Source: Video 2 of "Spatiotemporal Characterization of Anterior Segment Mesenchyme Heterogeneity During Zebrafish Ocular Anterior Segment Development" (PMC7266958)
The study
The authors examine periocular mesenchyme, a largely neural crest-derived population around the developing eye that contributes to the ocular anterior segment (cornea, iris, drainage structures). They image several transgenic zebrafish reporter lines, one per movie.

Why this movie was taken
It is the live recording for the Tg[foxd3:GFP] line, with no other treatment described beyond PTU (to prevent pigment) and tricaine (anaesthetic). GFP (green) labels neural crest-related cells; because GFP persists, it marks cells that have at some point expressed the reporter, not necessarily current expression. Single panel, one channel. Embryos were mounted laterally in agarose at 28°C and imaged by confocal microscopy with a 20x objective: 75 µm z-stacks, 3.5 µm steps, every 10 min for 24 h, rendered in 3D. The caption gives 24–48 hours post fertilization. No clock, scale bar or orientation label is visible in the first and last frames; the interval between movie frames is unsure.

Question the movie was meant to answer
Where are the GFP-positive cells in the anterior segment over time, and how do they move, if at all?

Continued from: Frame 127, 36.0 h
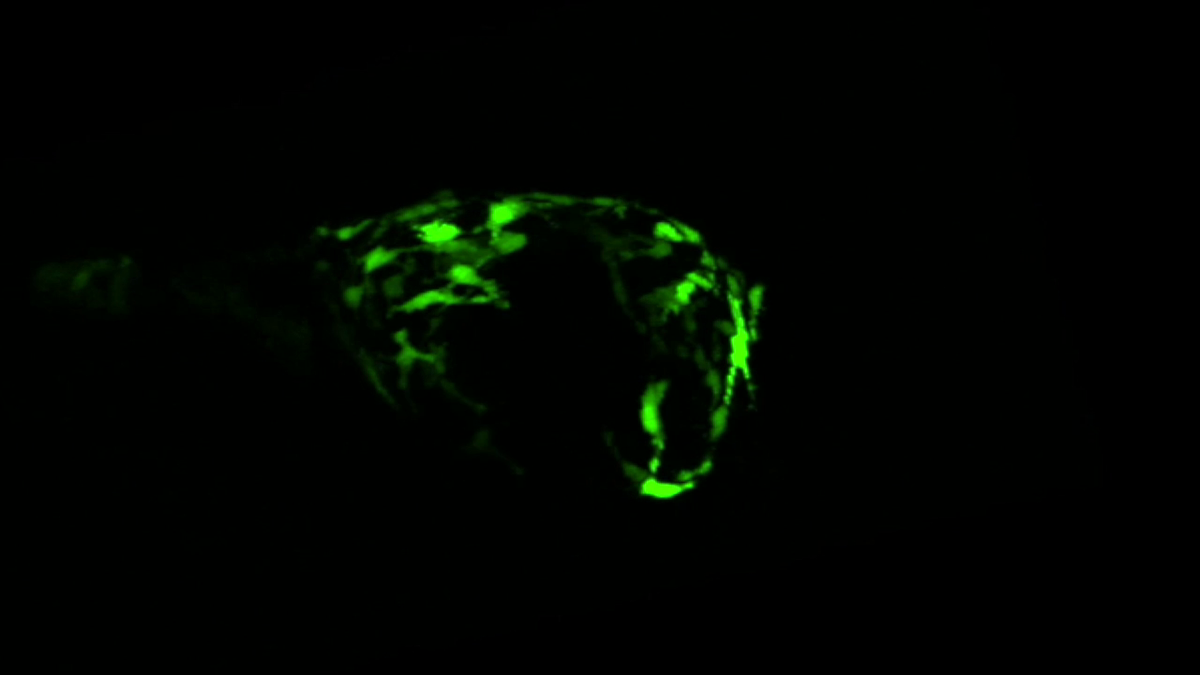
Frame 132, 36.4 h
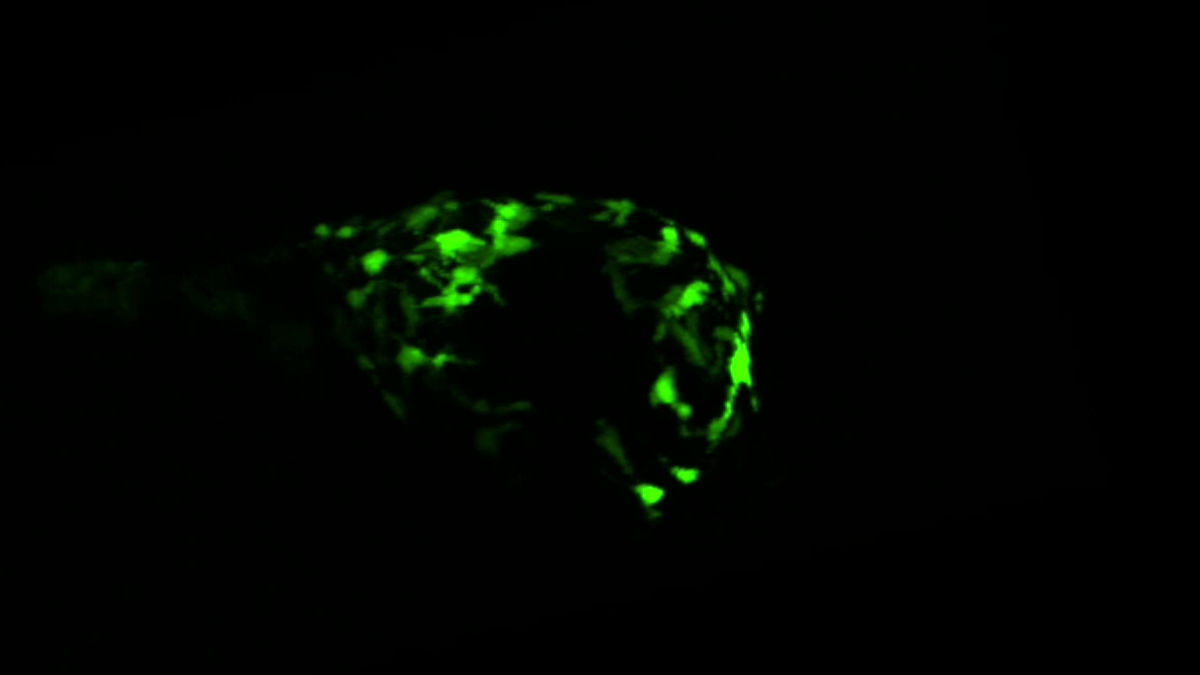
Foxd3-history cells on the far side are breaking contacts they had only just made, so the links closing the collar are temporary. Two compact bright bodies, set apart along the margin, have replaced the crescent-shaped leader. They lie toward its former two ends and together carry about nine-tenths of its measured signal, so the leader has probably split into daughters. No dividing intermediate was caught and the leader was partly saturated, so a contracted leader beside a brightened neighbour is still possible. The thread to the inner cell is gone; that cell has shortened into a triangular body with one bead beside it, probably recoiling under actomyosin tension once adhesion failed.

The bright rim cell edged forward, and its beaded process now meets the fainter cell ahead, so one contact formed as others were lost. The leader's faint companion has stretched inward along the opposite margin.

At the near shoulder, the star-shaped cell gathered into a rounder body with one main process pointing inward, consistent with polarisation. A fainter cell below it also reaches inward, but the central eye remains empty of bright cells.

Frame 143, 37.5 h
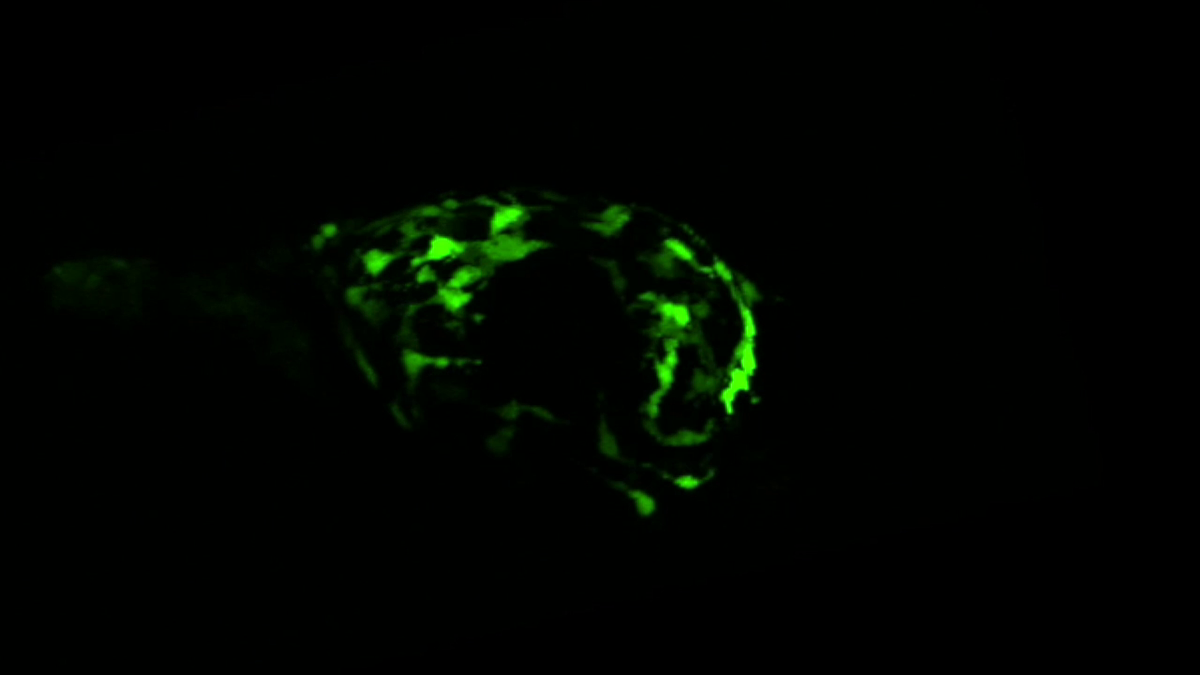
Foxd3-history cells on the far side now outline a second, inner arc inside the rim collar, by lengthening toward one another rather than heading for the centre. The triangular inner cell stretched both ways by 36.9 h, and by 37.5 h it nearly spans the gap between the bright cell above it and the faint cell below, which has drawn into a curved band. The lens edge may guide this curve. Recoil was therefore brief, and the cell repolarised along a new axis.

The bright rim cell lost its beaded link to that faint cell by 36.9 h and contracted, then stretched along the rim with a lobed front. The leader's two bodies stayed apart and each grew its own processes, as expected of two separate cells.

At the near shoulder, the inward process thinned and lengthened while its cell body stayed at the margin, and the network above it broke into compact bodies. Below the empty centre, a faint branched cell from the near side stretched toward the far side. The centre itself remains empty of bright cells.

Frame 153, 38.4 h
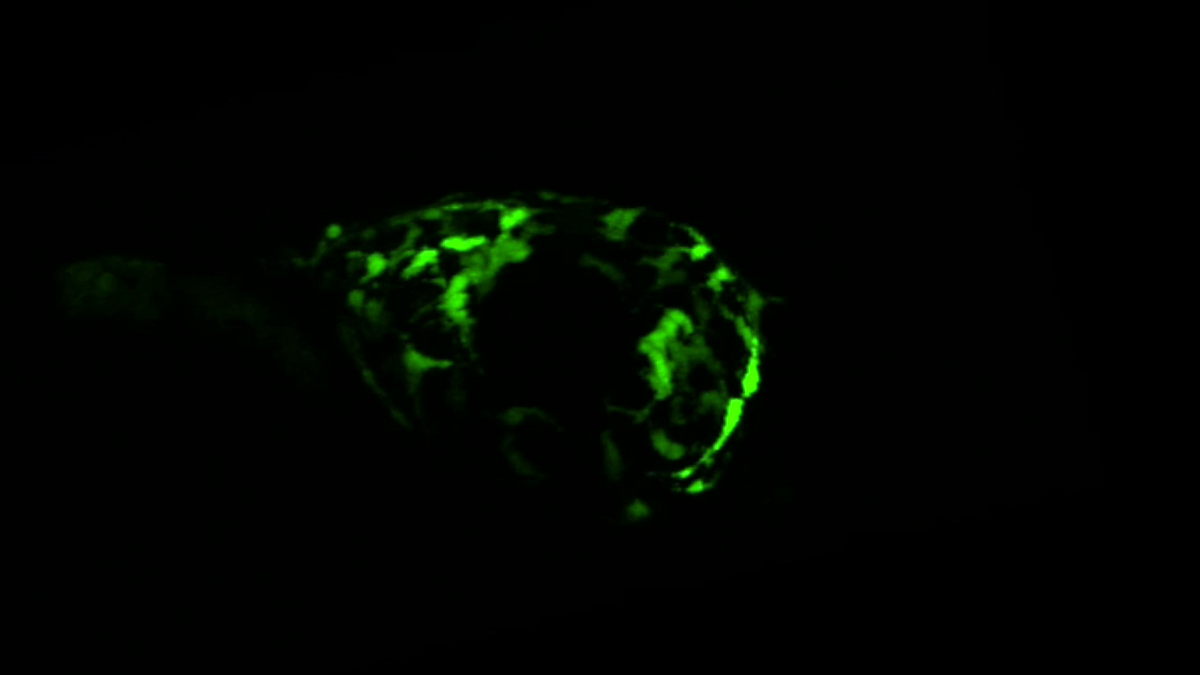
Foxd3-history cells on the far side are closing the outer collar while the inner arc comes apart, so that arc was a passing contact rather than a lasting structure. By 37.9 h the inner cell's lower end had swung away from the faint cell's band and pointed inward. By 38.4 h its body had drawn up against the bright cell above, leaving a thin branched process below, while the faint cell had shortened into a compact crescent. This fits lost adhesion followed by actomyosin contraction, with the inner cell pulled toward its stronger remaining contact.

Along the rim, the bright streak lengthened, then resolved into two tapered cells lying end to end. The front one extends a thin process almost to the leader's nearer body, suggesting file migration along the margin.

At the near shoulder, the long inward process shortened, while bodies above aligned in a chain along the empty centre's border, probably the lens edge. The centre remains empty of bright cells.

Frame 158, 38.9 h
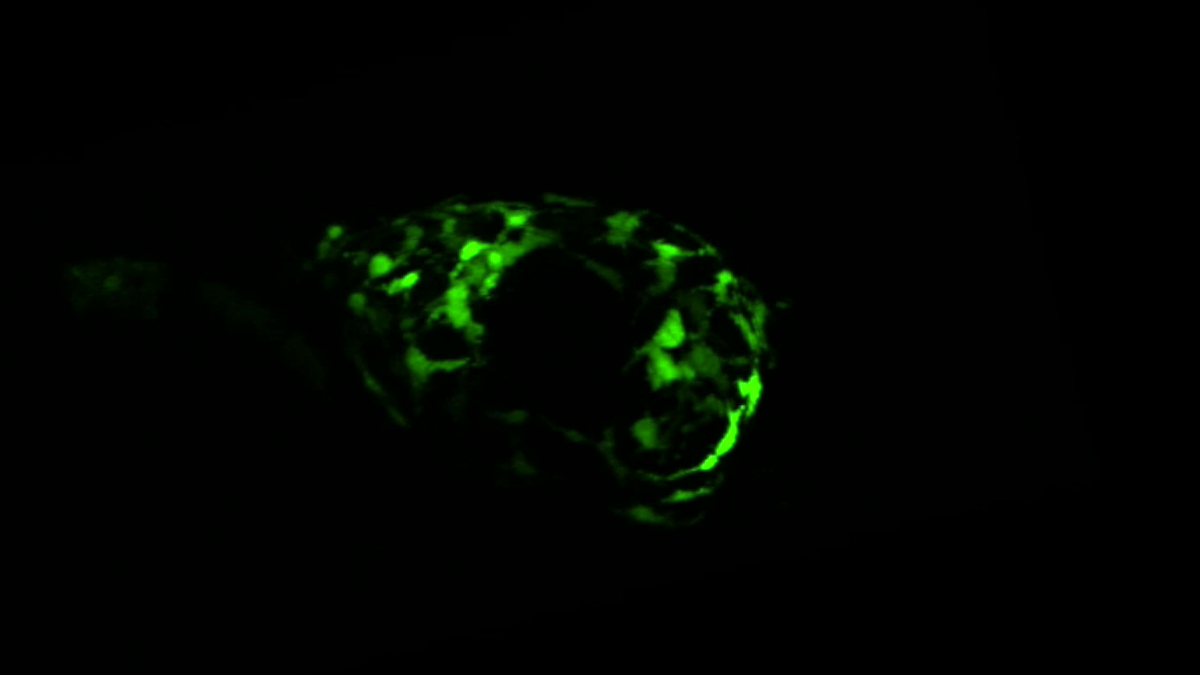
Foxd3-history cells on the far side are again separating as individuals inside the rim while the outer collar advances. The merged inner mass has resolved into a teardrop-shaped cell and a triangular one that meet at a narrow point, so overlap was brief and did not become a stable junction. The lower branched process is gone, and a fine new one reaches toward the centre from near their contact. Withdrawing one protrusion while extending another fits continued repolarisation. The faint crescent has become a compact, blocky body, probably by contraction.

Along the rim, the front cell's bulk has shifted ahead into its tapered process while its narrow rear stays near its old position. The cell behind has shortened and put out an inward lobe, so the file does not move in step. The leader's two bodies have lengthened along the lower margin.

Below the empty centre, faint cells from the two sides now nearly meet end to end, so the ventral border of the presumed lens is being bridged by dim cells. At the near shoulder, the inward process lengthens again while its cell body stays put. The centre remains empty of bright cells.

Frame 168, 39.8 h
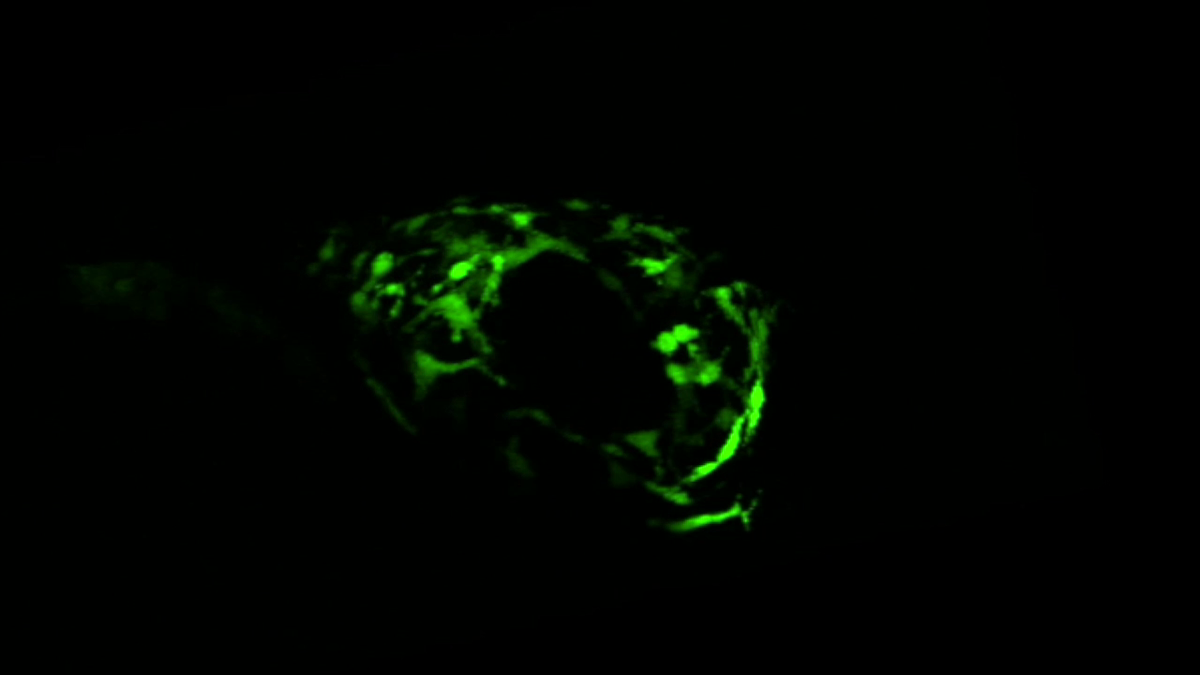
A foxd3-history cell inside the far rim has probably just divided, so local proliferation is likely adding to the anterior cells alongside migration. The teardrop cell had become a smooth, compact sphere by 39.3 h, and by 39.8 h two smaller, similarly bright bodies lie touching in its place. Rounding then pairing fits mitotic cortical stiffening followed by cytokinesis, though no chromosome marker confirms it. The triangular cell beside it stretched obliquely toward the rim, then gave way to two rounded bodies joined by fainter signal. Without a sphere beforehand, this could be division or contraction beside an overlapping neighbour. The fine process toward the centre was gone by 39.8 h.

Along the rim, the rear cell withdrew its inward lobe and lengthened until it overlapped the front cell, which made little further progress. A bright, fork-ended cell now lies along the lower margin, either brightened or newly in view.

Below the empty centre, the faint cells formed one thin strand from near to far side by 39.3 h. At the near shoulder, the inward process has grown a thin, beaded tip. The central eye remains empty of bright cells.

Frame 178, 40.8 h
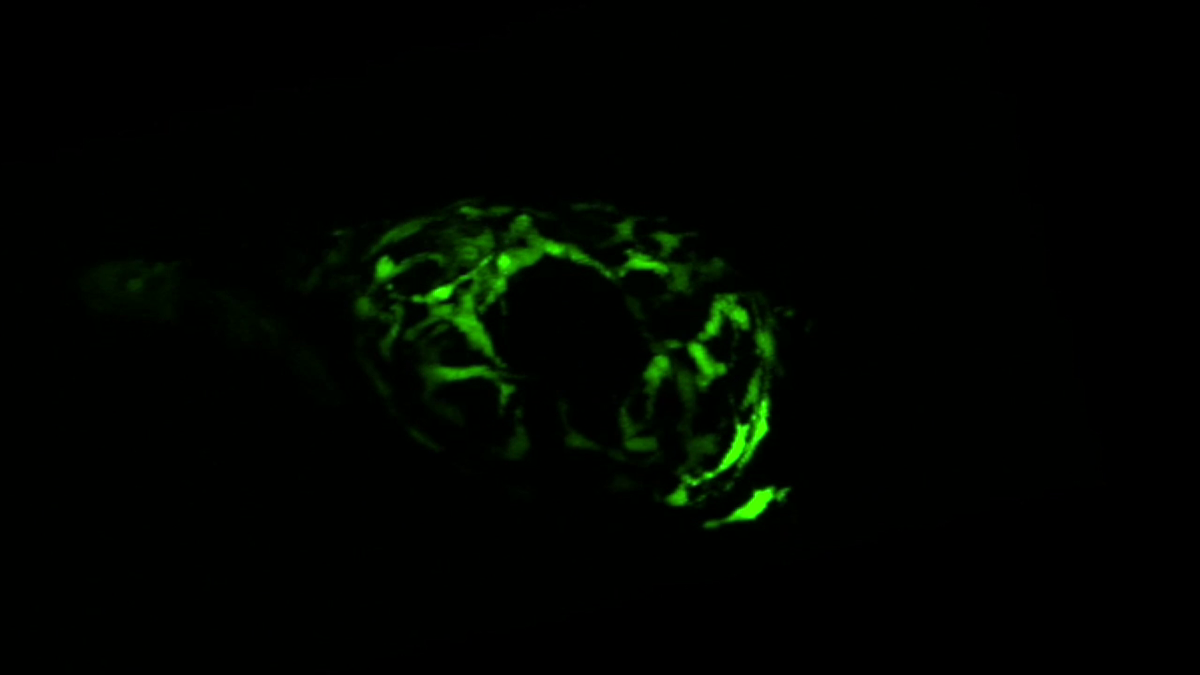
Foxd3-history cells born from the probable division inside the far rim are now dispersing, which strengthens the division reading. The touching bodies had separated and elongated by 40.3 h. By 40.8 h one lies lower along the border of the empty centre with a thin process drawn out below it, while the other has probably moved outward to join a rim cell in a hooked chain. Adhesion regained after rounding, perhaps with contact repulsion, would explain this quick respreading. Between them, one of the lower bodies has become a rod-shaped cell, so it too is spreading.

The faint triangular cell has flattened and extended a process up the same border toward the inner daughter. At the top, a thin beaded extension now reaches a bright far-side cell, so contacts line the upper border of the presumed lens. Below the centre, the faint strand parted into separate cells by 40.3 h, so the ventral bridge was temporary.

Along the rim, the front cell thickened and its beaded process now meets the leader's nearer body. The fork-ended cell contracted into a thick spindle. The central eye remains empty of bright cells.

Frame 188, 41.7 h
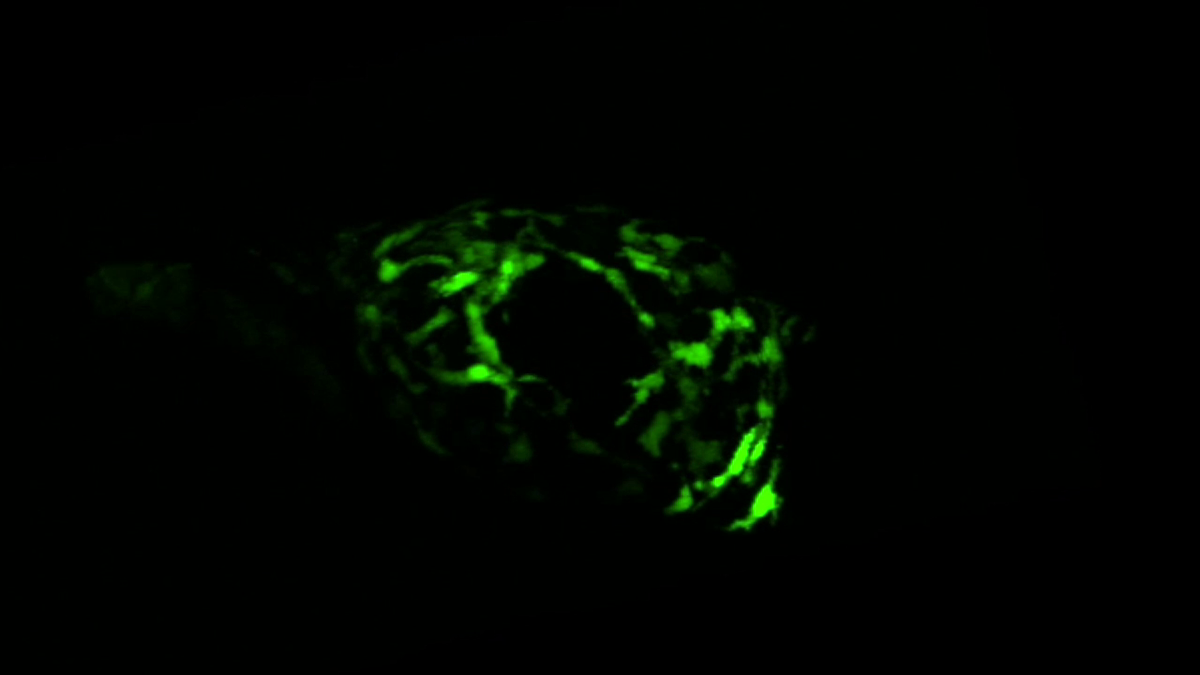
Foxd3-history cells are now advancing along the border of the empty centre from both sides, lining the presumed lens edge rather than crossing it. At the top, the cell behind the beaded extension left the top mass and stretched down this border by 41.3 h, nearly meeting the rod-shaped cell, which had lengthened toward it. By 41.7 h the rod-shaped cell had contracted into a compact mass, leaving a gap, so encirclement again relies on temporary reaches.

The faint triangular cell lengthened to touch the inner daughter by 41.3 h, then shortened and separated. The daughter meanwhile sprouted fine processes and shifted its cytoplasm into one long, beaded arm along the border, consistent with repolarisation after contact.

At the near shoulder, a bright body moved into its process and reached the border, sending a thin arm along the lower edge.

Along the rim, an upstream cell branched inward, while the thick spindle contracted and turned a process toward the file. The centre remains empty of bright cells.

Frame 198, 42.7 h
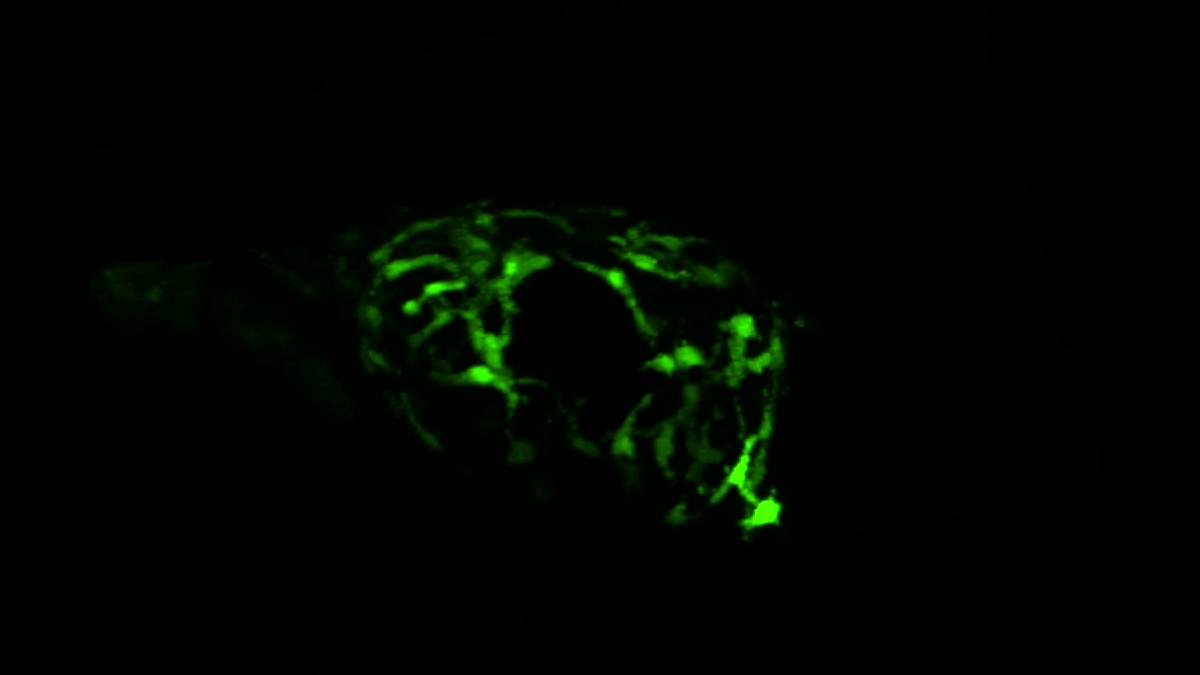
Foxd3-history cells are lining the presumed lens edge by moving their bodies along arms already laid down, the extend-then-translocate sequence again. Inside the far rim, the inner daughter straightened into a rod along its beaded arm by 42.2 h. By 42.7 h its body sat where the arm had ended, with a thin process trailing back, consistent with actomyosin pulling the body onto new adhesions. The cell descending from the top likewise moved its body down the border as its connection to the top mass thinned away. The compact mass ahead resolved into two adjoining bodies; without a preceding sphere, overlap is as likely as division.

Along the rim, the front cell forked by 42.2 h, and one arm met the bright former spindle. The arm toward the leader's nearer body then shortened, so contact probably stabilised one front over the other.

At the near shoulder, border cells mostly held position while one cell above drew out away from the centre. The centre remains empty of bright cells.

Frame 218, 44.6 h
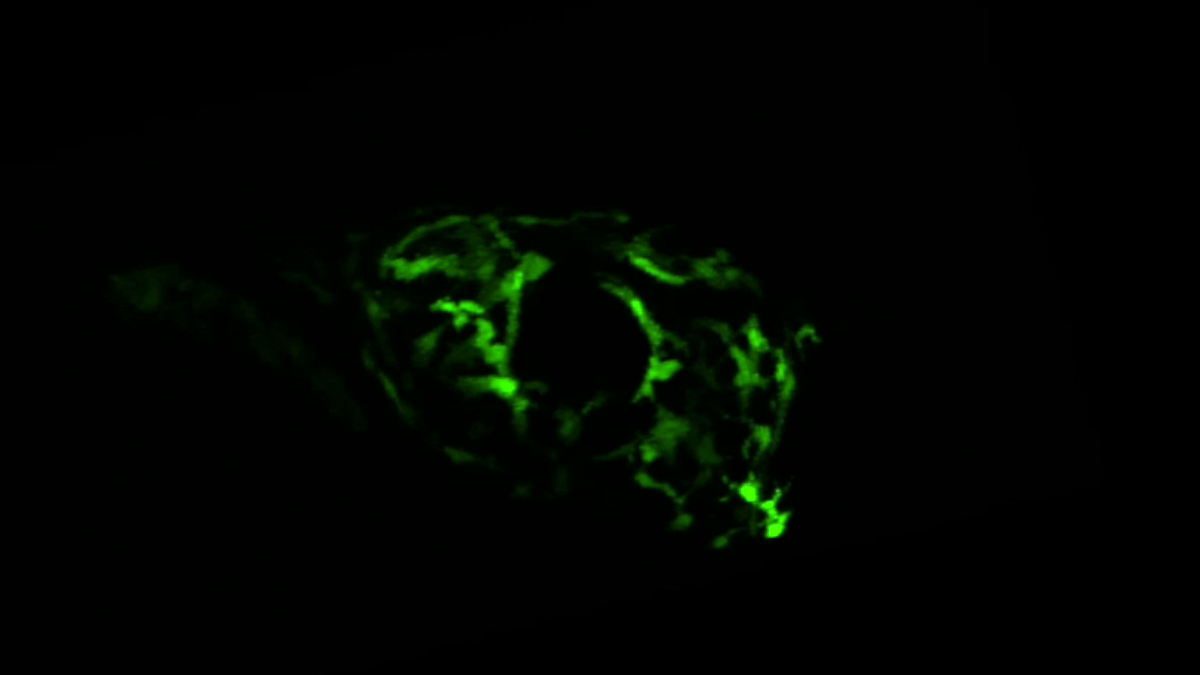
Foxd3-history cells now line both sides of the presumed lens edge almost continuously, because neighbours have stretched along it and met. On the far side, the two adjoining bodies had closed into one mass by 43.4 h, which favours overlap over the division I left open. The descending cell then lengthened to reach this mass by 44.3 h, and by 44.6 h the mass had extended a process farther down the border, consistent with the edge guiding protrusions. On the near side, a thin straight strand links the top mass to the bright lower cell, whose bulk has shifted against the border. Gaps remain above and below, and the centre stays empty of bright cells.

The inner daughter left this border, curving outward and stretching toward the lower rim, so lining it is reversible. Along the rim, the front cell kept its contact with the former spindle until about 44.3 h, then abruptly contracted into a compact body with beads nearby, probably retraction remnants. That contact therefore did not lastingly stabilise its front, as I had suggested.

